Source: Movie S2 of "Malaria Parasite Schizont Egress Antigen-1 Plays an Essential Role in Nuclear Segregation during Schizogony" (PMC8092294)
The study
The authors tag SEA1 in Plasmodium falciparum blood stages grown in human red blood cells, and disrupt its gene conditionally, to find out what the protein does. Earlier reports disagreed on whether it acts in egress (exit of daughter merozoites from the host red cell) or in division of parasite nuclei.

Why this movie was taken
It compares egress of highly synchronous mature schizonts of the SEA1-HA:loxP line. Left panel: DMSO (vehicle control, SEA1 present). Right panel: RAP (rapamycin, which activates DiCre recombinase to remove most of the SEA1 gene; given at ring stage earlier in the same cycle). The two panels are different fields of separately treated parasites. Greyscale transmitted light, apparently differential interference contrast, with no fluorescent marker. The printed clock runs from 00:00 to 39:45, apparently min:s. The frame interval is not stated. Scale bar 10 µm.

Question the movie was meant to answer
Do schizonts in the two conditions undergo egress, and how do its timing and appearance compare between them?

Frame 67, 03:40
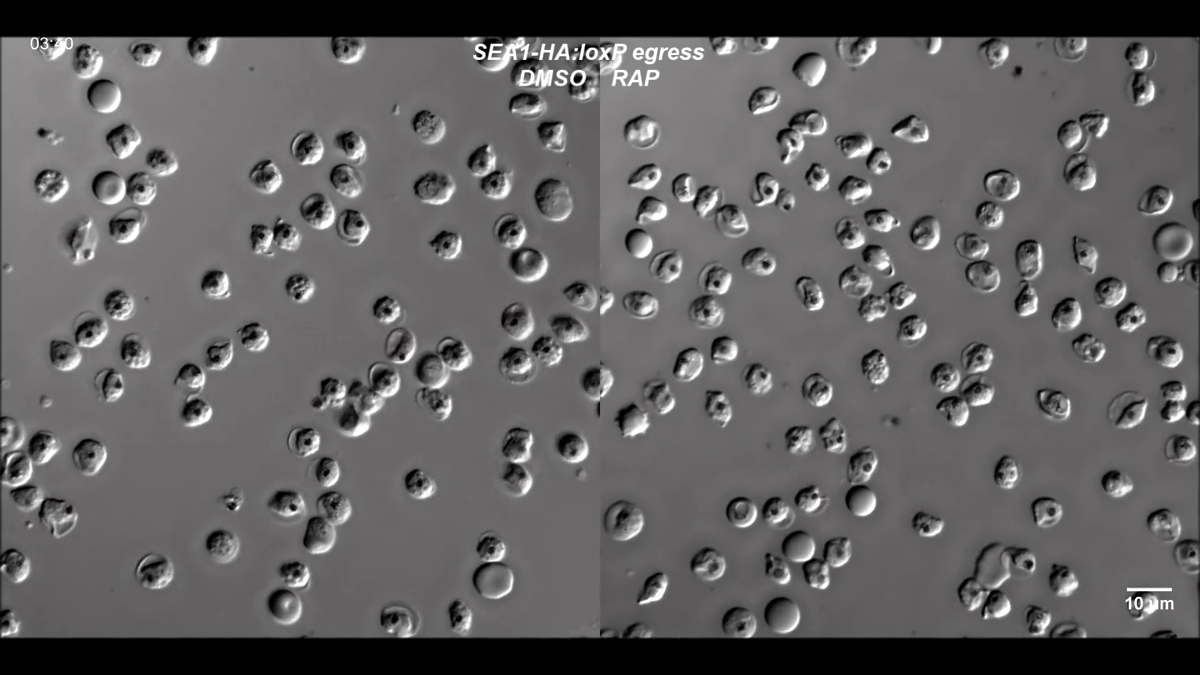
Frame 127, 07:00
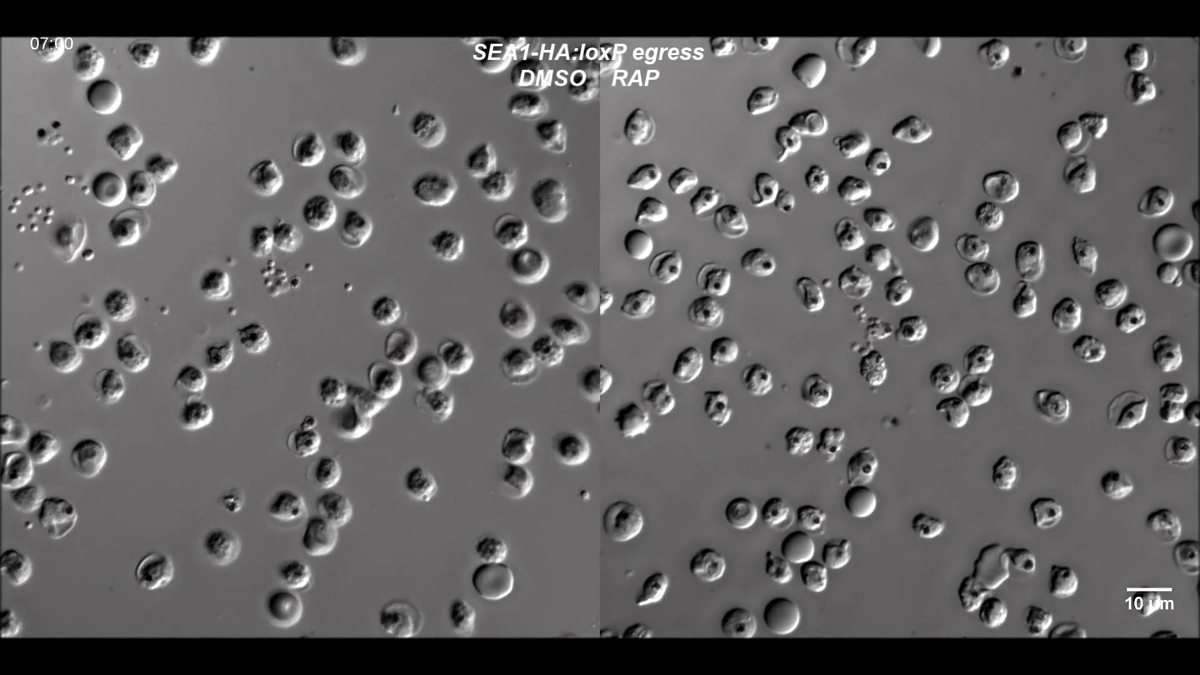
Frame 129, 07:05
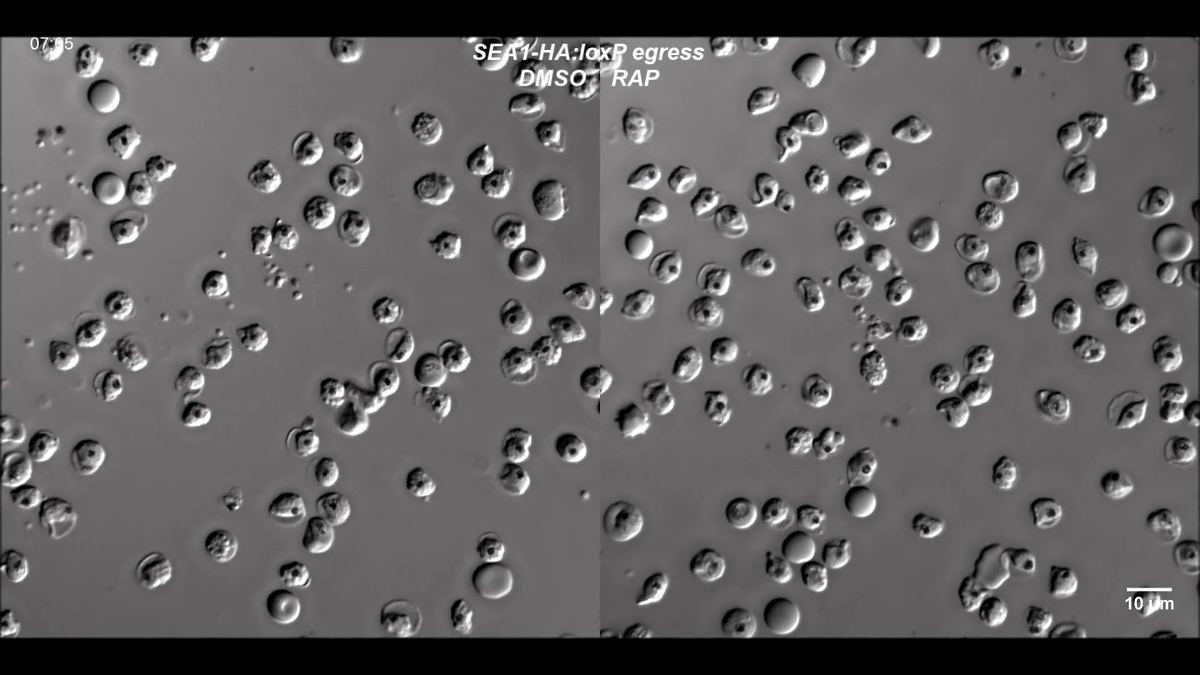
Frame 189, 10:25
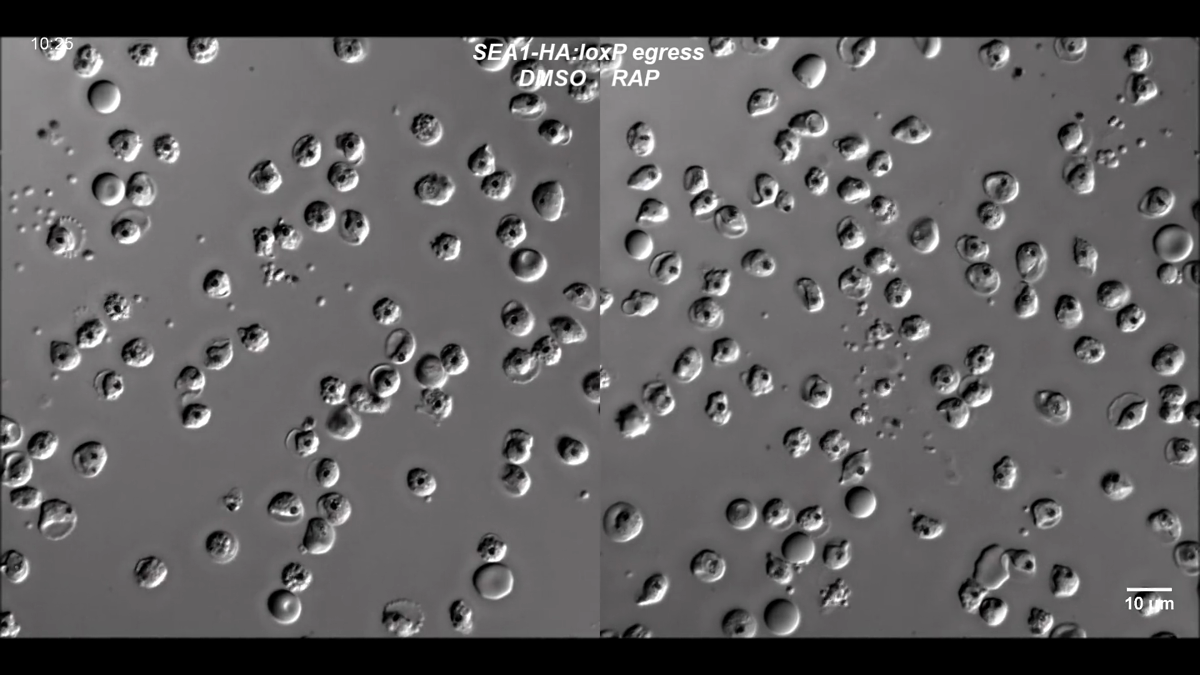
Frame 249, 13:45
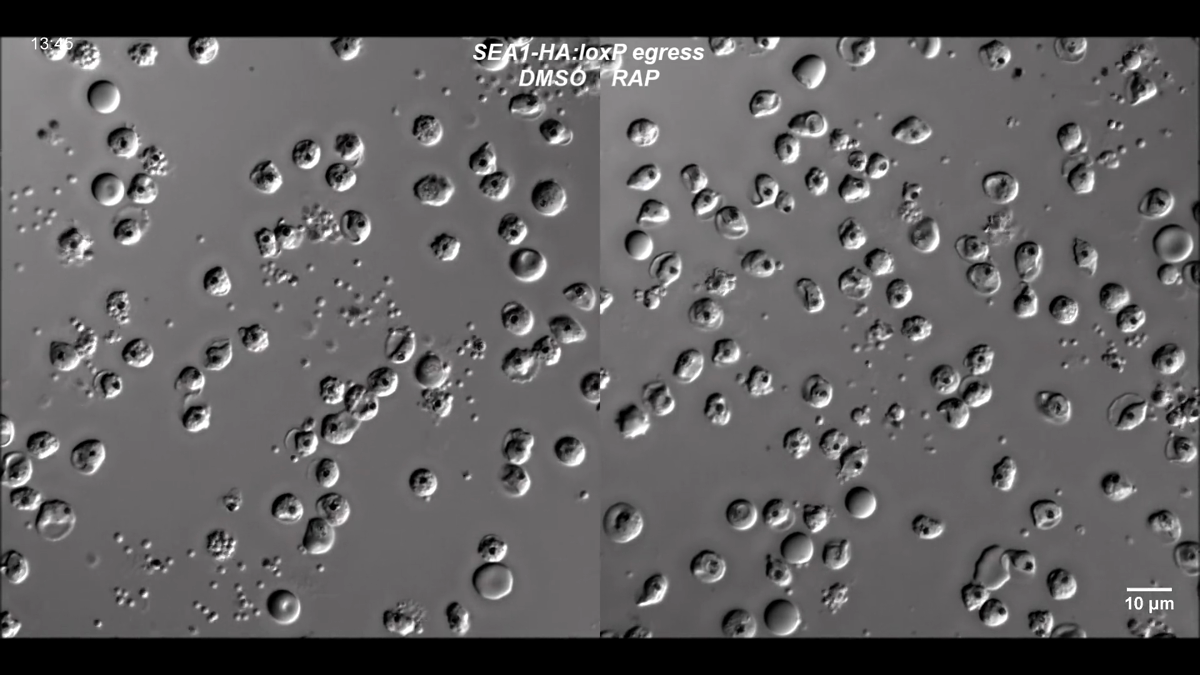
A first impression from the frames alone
The egress clock starts at nearly the same time whether or not the schizont has been fully partitioned. First ruptures come by about 05:05 in DMSO and 05:35 in RAP, and both fields enter a wave by about 10:25 to 13:45, although RAP products look incompletely divided. Inference: no strict checkpoint makes host rupture wait for complete segmentation. A shared start such as washout of a reversible egress inhibitor, common in this type of assay but not stated in the background, could also align the onset. In other work, loss of PfMOP also leaves segmentation faulty with normal rupture timing.

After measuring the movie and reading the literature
Badly divided malaria parasites still burst, but fewer
In this one pair of fields, malaria parasites that divide badly begin bursting out of red blood cells at about the same minute as normal ones but fewer burst within 40 minutes, which the paper already reports, and the shared start may simply come from washing off a drug that holds them all at the brink.

A malaria schizont normally cuts itself into separate merozoites and then bursts its host cell. The first reader saw control and SEA1-disrupted (RAP) schizonts begin bursting at nearly the same time although RAP products look badly divided, and inferred that bursting does not wait for division.

What could not be tested comes first. There is no field without possible drug synchronisation, no vacuole or calcium reporter, and no view of segmentation in cells that never burst. My automated remnant-size measure failed to tell control from RAP, so its null result is void.

The onset is real in this field pair. I saw no rupture in sampled frames to 75; the first come at 5.0 min in control and 5.4 min in RAP. By 13:45, 11 of 63 control and 10 of 77 RAP cells had ruptured (p=0.48). This is similarity, not equality: the third-event difference could lie from about 6 min early to 6 min late.

Then the curves part. At the end 45 of 63 control and 36 of 77 RAP cells had ruptured (p=0.004). Of those intact at 13:45, 34 of 52 and 26 of 67 went on to rupture (p=0.005). The shortfall depends on which cells count as schizonts: it is lost if 20 intact RAP cells are excluded. By eye, 28 of 36 RAP ruptures left clusters, 8 of the first 10 among them, so poorly divided schizonts do not all burst last.

The interpretation is partly right. A strict requirement for complete segmentation is contradicted. A clock indifferent to segmentation is untested. The paper refers its egress videos to an earlier method that used compound 2, a reversible inhibitor of the kinase that triggers egress; release from a related inhibitor gives 85% egress within 30 min. That this movie began with such a washout is inference. If it did, a shared start is expected.

The paper already reports the biology: normal segmentation is not a prerequisite for egress. Fig 5D plots fewer RAP ruptures in 40 min in five matched pairs, in the range of my counts, and Fig 5A and 5C show delay. Figs 4 and S1 show the faulty partitioning. Replicates showing RAP reduced or later partly meet the reader's own refutation test. PfCINCH work reached the same conclusion with inhibitor washout, and PfMOP knockdown gave similar rupture kinetics with agglomerated daughters.

The other movies follow one cell each and cannot test timing. What is left as new is one unreplicated curve. Confirmed onset, already reported conclusion, low score.

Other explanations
For the shared onset (alternatives): (1) an egress clock that runs identically whatever the segmentation state, about 10%. For: similar counts by 13:45 (11/63 v 10/77). Against: 45/63 v 36/77 at the end; Fig 5A, 5C, 5D. (2) A real RAP delay of a few minutes hidden by few events, about 20%. For: the interval reaches +6.2 min; the paper says slightly delayed. Against: the 3rd to 5th RAP events here are earlier than in DMSO.
For the later shortfall (untested; may act together): (3) slower or uneven maturation of SEA1-null schizonts, about 50%. For: Fig 5A delay, yet egress about 90% of control overnight. (4) A soft checkpoint that slows or blocks the worst-divided, about 25%. For: 41/77 RAP cells intact at the end. Against: no visible late skew of clusters (15/18 early, 13/18 late), but this looks only at cells that ruptured. (5) Difference in field composition or in my schizont calls, about 25%. For: p=0.44 if 20 intact RAP cells are dropped. Against: same direction in five matched pairs in Fig 5D.
(6) Early RAP ruptures are unexcised or normal cells, under 10%: 8 of the first 10 left clusters.

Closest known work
Nearest: PMC8092294 itself (opened), same parasites and same conclusion, with delay reported. Next: PMC6522492, PfCINCH (opened), states 'proper segmentation is not a prerequisite for egress' and that both conditions egress rapidly after PKG inhibitor C1 is washed out; different gene, no rupture curve in what I read. PMC4853479, PfMOP (opened): similar rupture kinetics and timing with and without knockdown, residual agglomerates; different gene. PMC6030552, GAP45 (opened): the video method with compound 2; normal egress. PMC3649973 (opened): 85% egress within 30 min of C1 removal, wild type. PMC5472185, PfCyc1 (not opened; listed). What is left as new: only the minute-scale curve from one field pair (similar counts to 13:45, then separation).

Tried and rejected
Free-merozoite counts by texture segmentation missed obvious merozoites: dropped. Template-match drops missed in-place ruptures and flagged moving cells, so they only guided scoring by eye. Automated remnant size showed no relation to rupture time in RAP (Spearman 0.06, p=0.74; early and late half medians 722 and 645 px, p=0.65), but it also failed to separate DMSO from RAP (medians 900 and 696 px, p=0.12, opposite to the expected direction) because neighbours and merozoite sheets merge, so this null counts for nothing. Fisher test at the end lost significance when 20 intact RAP cells were removed. The paper was opened in the same batch as the first frames, so scoring was not blind to its claims.

